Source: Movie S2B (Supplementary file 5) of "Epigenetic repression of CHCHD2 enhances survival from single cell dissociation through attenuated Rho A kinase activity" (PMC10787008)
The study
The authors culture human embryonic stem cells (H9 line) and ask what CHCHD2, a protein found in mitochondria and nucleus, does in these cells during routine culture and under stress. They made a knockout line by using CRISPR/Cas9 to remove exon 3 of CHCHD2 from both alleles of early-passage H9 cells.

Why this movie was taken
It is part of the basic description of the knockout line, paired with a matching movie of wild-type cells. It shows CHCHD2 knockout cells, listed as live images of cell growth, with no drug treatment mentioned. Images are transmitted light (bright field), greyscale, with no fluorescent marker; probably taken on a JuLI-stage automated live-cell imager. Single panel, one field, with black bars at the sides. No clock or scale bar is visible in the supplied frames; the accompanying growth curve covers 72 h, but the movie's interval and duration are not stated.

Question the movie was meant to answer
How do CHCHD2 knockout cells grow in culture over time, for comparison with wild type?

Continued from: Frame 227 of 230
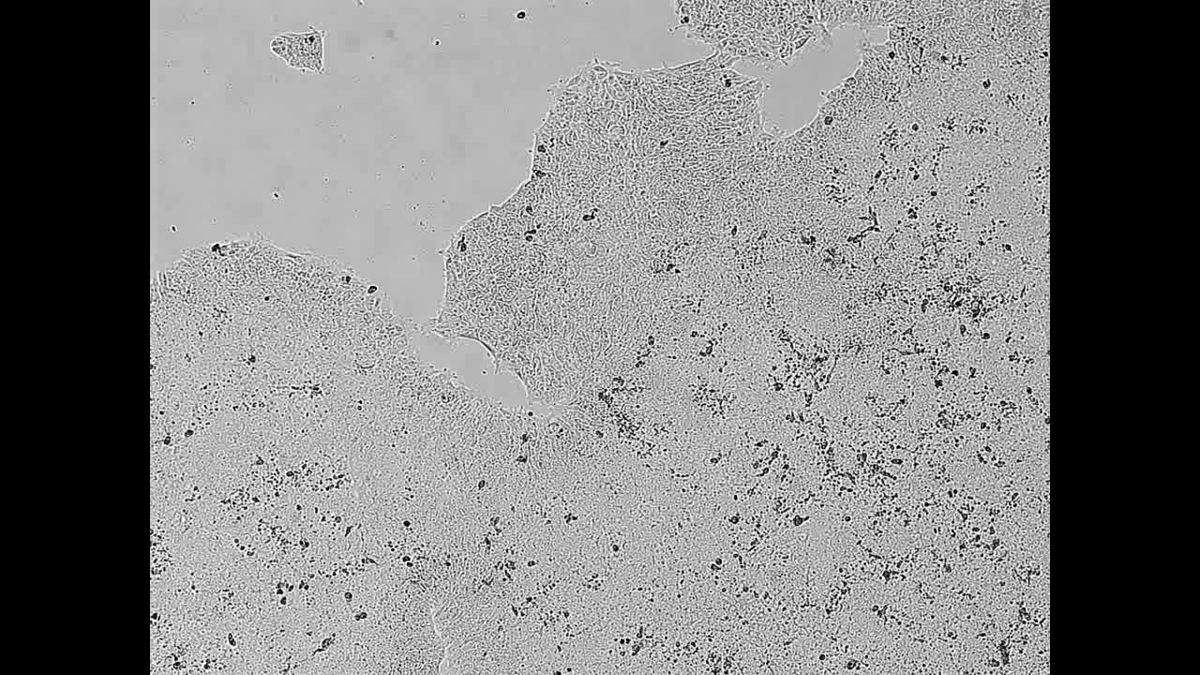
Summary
Human embryonic stem cells grow as epithelial colonies that expand by division, spreading and fusion. Cadherin junctions probably join their cells, while actin protrusion and myosin tension shape their edges. At frame 1, the knockout cells formed scattered, attached colonies covering roughly an eighth of the field. By frame 33 flattening and the first fusions had nearly doubled that area; around frame 62, smaller colonies moved and alternated between spreading and contraction. From frames 91 to 175, contacts widened into seams and sheets smoothed their margins. The central oval enlarged while separate, then joined the lower epithelium by frame 200. Gaps closed or narrowed to seams by frame 227, when cells covered roughly four fifths of the field. Dark clumps, probably dying or extruded cells, multiplied in dense regions without visibly breaking the sheet. These times are frame numbers: the file holds only 49 distinct images, each repeated for several frames, and their interval is unknown.

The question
The movie answers the question partly. CHCHD2-knockout cells attach, stay cohesive and expand from scattered colonies to near confluence (frames 1, 62, 143, 200 and 227). Fusion alone cannot explain the larger covered area. The oval's growth by about a third between frames 143 and 164, while separate, makes division likely, although spreading contributes and cells entered from outside the field. I could not count divisions, because images are too far apart and cells in dense sheets cannot be resolved. The movie therefore gives neither a doubling time nor a death rate. In the companion movie, probably wild type by file order, colonies started sparser but spread, moved, fused and gathered dark bodies in the same way. Its coverage rose from 30 to 75% of the field in about 111 movie frames, against about 123 here. If the two share an interval, growth in area was similar; one field each, different seeding and unstated timing cannot exclude a modest effect of CHCHD2 loss.

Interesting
First, dark clumps concentrate in older, dense interiors and are several-fold sparser in the oval (frames 200 and 227). Crowding, medium depletion or a lowered apoptotic threshold could explain this. CHCHD2 restrains Bax in other cells [PMC5480048], but primed pluripotent cells already have a low threshold [PMC4197944], and the probable wild type also accumulates dark bodies, usually rounder ones. I am confident of the pattern, not the cause. Caspase-3/7 and membrane-integrity dyes, with medium changes, matched wild type and CHCHD2 re-expression, would test it.

Second, the isolated cluster grew in steps. It flattened early, kept nearly the same footprint from about frame 60 to 121, drifted partly out of view, and by frame 227 covered nearly four times its starting area. Small clusters may divide or survive poorly at first and then recover. A small cluster in the probable wild type also stayed small beside expanding colonies. Confidence is low, with one cluster partly hidden; nuclear-reporter tracking across starting sizes, with and without ROCK inhibitor, would help.

Third, one gap shrank as a round hole, while another narrowed from its sides to a seam (frames 200–227). In other epithelia, local edge curvature sets how crawling and actomyosin-cable tension share closure [PMC4510701], which may apply here. I am fairly sure of the shapes, not the mechanism; micropatterned gaps, live actin and myosin imaging, and rim laser cuts could test it.

